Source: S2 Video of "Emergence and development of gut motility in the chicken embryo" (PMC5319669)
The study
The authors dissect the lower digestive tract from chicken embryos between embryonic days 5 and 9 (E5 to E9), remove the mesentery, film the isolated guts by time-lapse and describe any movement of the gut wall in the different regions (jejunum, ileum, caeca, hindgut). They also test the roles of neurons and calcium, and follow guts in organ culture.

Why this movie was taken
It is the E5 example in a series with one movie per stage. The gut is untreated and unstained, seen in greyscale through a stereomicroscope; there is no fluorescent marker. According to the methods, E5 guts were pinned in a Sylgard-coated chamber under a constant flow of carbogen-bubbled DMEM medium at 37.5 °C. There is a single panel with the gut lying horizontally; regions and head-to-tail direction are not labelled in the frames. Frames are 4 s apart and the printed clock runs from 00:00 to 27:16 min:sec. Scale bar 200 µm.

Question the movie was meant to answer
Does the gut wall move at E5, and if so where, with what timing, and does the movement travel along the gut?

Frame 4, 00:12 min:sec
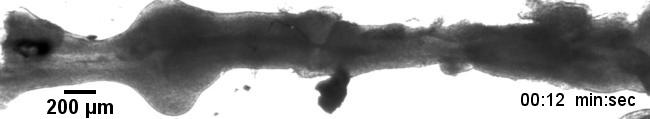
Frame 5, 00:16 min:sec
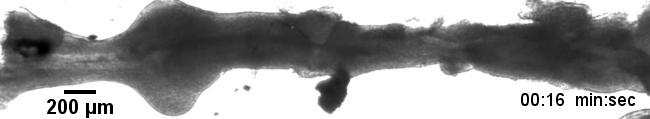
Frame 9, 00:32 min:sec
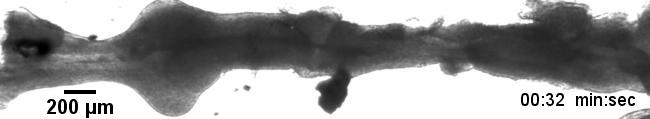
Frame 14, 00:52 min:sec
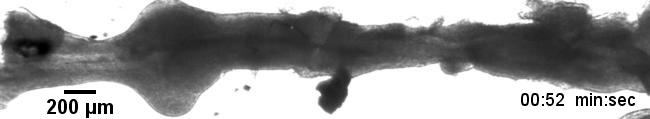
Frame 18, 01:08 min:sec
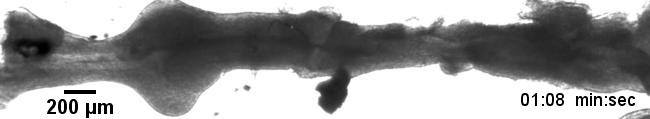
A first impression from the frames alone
The remnant moves outward several seconds before the ileum swings, so the pacemaker may not be in the gut wall. The notes record an outward shift of 1 to 2 µm of the remnant before swings of the ileum, and again in the last frames when another beat was due. This early phase goes outward and then reverses, which passive following of the ileum would not produce. The source could be vascular or stalk smooth muscle in the remnant, or an earlier shortening on the jejunal side of its root. If the tag is the source, E5 gut motility in this preparation would be partly motility of the attached tissue.

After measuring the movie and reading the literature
Gut stump moves together with the beating jejunum
In one isolated day-5 chick gut, the dark stump at the umbilicus moves outward about 8 seconds before the ileum swings upward in 22 of 22 beats, but the gut wall beside it starts in step with it, so the stump is more likely a passenger than a pacemaker, although no experiment tested this.

What cannot be tested here comes first: the film has no cut remnant, no calcium signal and only 4 s frames, so where the beat starts is inferred. Everything below is one gut and 22 beats.

The E5 gut beats every 71 s (14 mHz), matching points in the paper's plot. The reader's observation holds. The remnant creeps outward, speeds up from about -12 s, moves 2.5-2.8 µm beyond its ramp and snaps back. It precedes the upward swing of the ileum by 7.6±0.5 s in 22 of 22 beats, or 6.8-11.9 s in 21-22 of 22 across thresholds and baselines. Still scale bar and unlocked specks exclude drift. The lead is not complete: the lower ileum's sideways slide begins with the remnant.

A lead over the ileum does not make the remnant the source. The jejunal edge beside its root takes its first outward step in the same frame in 19 of 22 beats; opposite wall, jejunal top, interior and bump do so in 15-17 of 22. In the last frame all these parts step outward while the ileum does not. Rigid motion of the surrounding wall predicts 1.85 of the remnant's 2.27 µm at -8 s and 2.51 of 3.28 µm at -4 s, and motion is largest near the root and smallest at the tip. A carried appendage would look like this. So following the jejunal side, which the reader listed as an alternative, fits better than a pacemaker in the remnant.

Several measurements do not help this reading. With a flat baseline, the jejunal interior starts 1.6-2.3 s and the bump 4.2-5.3 s after the remnant, in 18-22 of 22 beats. That baseline penalises parts still drifting the other way, but it means the farther jejunum is not shown to move first. Order within the remnant is unreliable. The remnant also moves more than the rigid wall predicts and appears 1.8-2.5% shorter on the way out; drag, tilt or its own contraction are all possible. Its beat-to-beat correlation with the wall is no better than with the ileum.

The paper already states that the sole E5 beat is in the distal jejunum next to the umbilicus, and its analysis box begins beside the remnant. It does not mention the remnant's motion or the carried ileum. In E6, averaged over 13 beats, the umbilical mass moves with adjacent gut; no second fresh E5 film exists. Later work maps many E8-E12 wave origins at the umbilical border of the gut. What remains new is a small description: in a tethered E5 gut, relative movement alone does not locate the start of the beat.

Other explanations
1. Remnant muscle drives the beat: about 5%. For: shortening starts with the beat; flat-baseline timing puts the farther jejunum later. Against: no lead over adjacent wall at 4 s resolution; its tip moves outward too (+2.2 µm), so no anchorage to pull on is seen; wall-predicted motion accounts for most of the outward part.
2. The wall at the root/umbilical border starts the beat, just ahead of the more distant jejunum: a version of the preferred explanation, not separable from it here.
3. Remnant contracts as a follower of the wall: about 12%. For: excess motion and axial strain. Against: drag or out-of-plane tilt would do the same; no marker.
4. Passive following of the ileum: about 2%. Against: the upward swing comes later in 21-22/22 and is opposite in direction. Not fully excluded, because the lower ileum's sideways slide starts at the same time.
5. Artefact: under 1%. 22 locked beats, still scale bar, unlocked specks.

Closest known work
Nearest: PMC5319669 (opened), same gut: already places the only E5 beat in the distal jejunum beside the umbilicus. What is left as new is only the description that remnant, umbilical wall and ileum are displaced with that beat, in one gut.
PMC8874353 (opened, passages): at E8-E12 wave origins are frequent at the jejunum-ileum border, connected to the umbilicus, with a suggested mechanical influence of a branching point. Differs in stage; origins are mapped along the gut axis, not in a stalk.
PMC9465477 (opened, passages): models nucleation by random self-depolarisation plus refractory period, no pacemaker needed; E8-E14.
PMC5902462 (opened, motility passages): vitelline duct transmits tension to the gut; concerns growth, not beating.
PMC11903454 (abstract only): caecal fragments have a latent rhythm.
5 searches returned no paper on a stalk pacemaker.

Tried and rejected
Edge-only tracking suffers the aperture effect, so a dense two-axis field was used. Tracking near the clock was contaminated. Fixed-row remnant widths and area mix shape with translation and were not read as contraction. Column-wise gut widths fail at the remnant and debris. The axial jejunal onset 2.7 s before the remnant was not relied on, because the tapering ramp can mimic it. The first onset run failed on an array error, redone in a check. Sub-second orders are dropped: onset against baseline and threshold was tested and the order of jejunal interior and bump flips with baseline. Split halves both show the joint outward rise of remnant and jejunum.

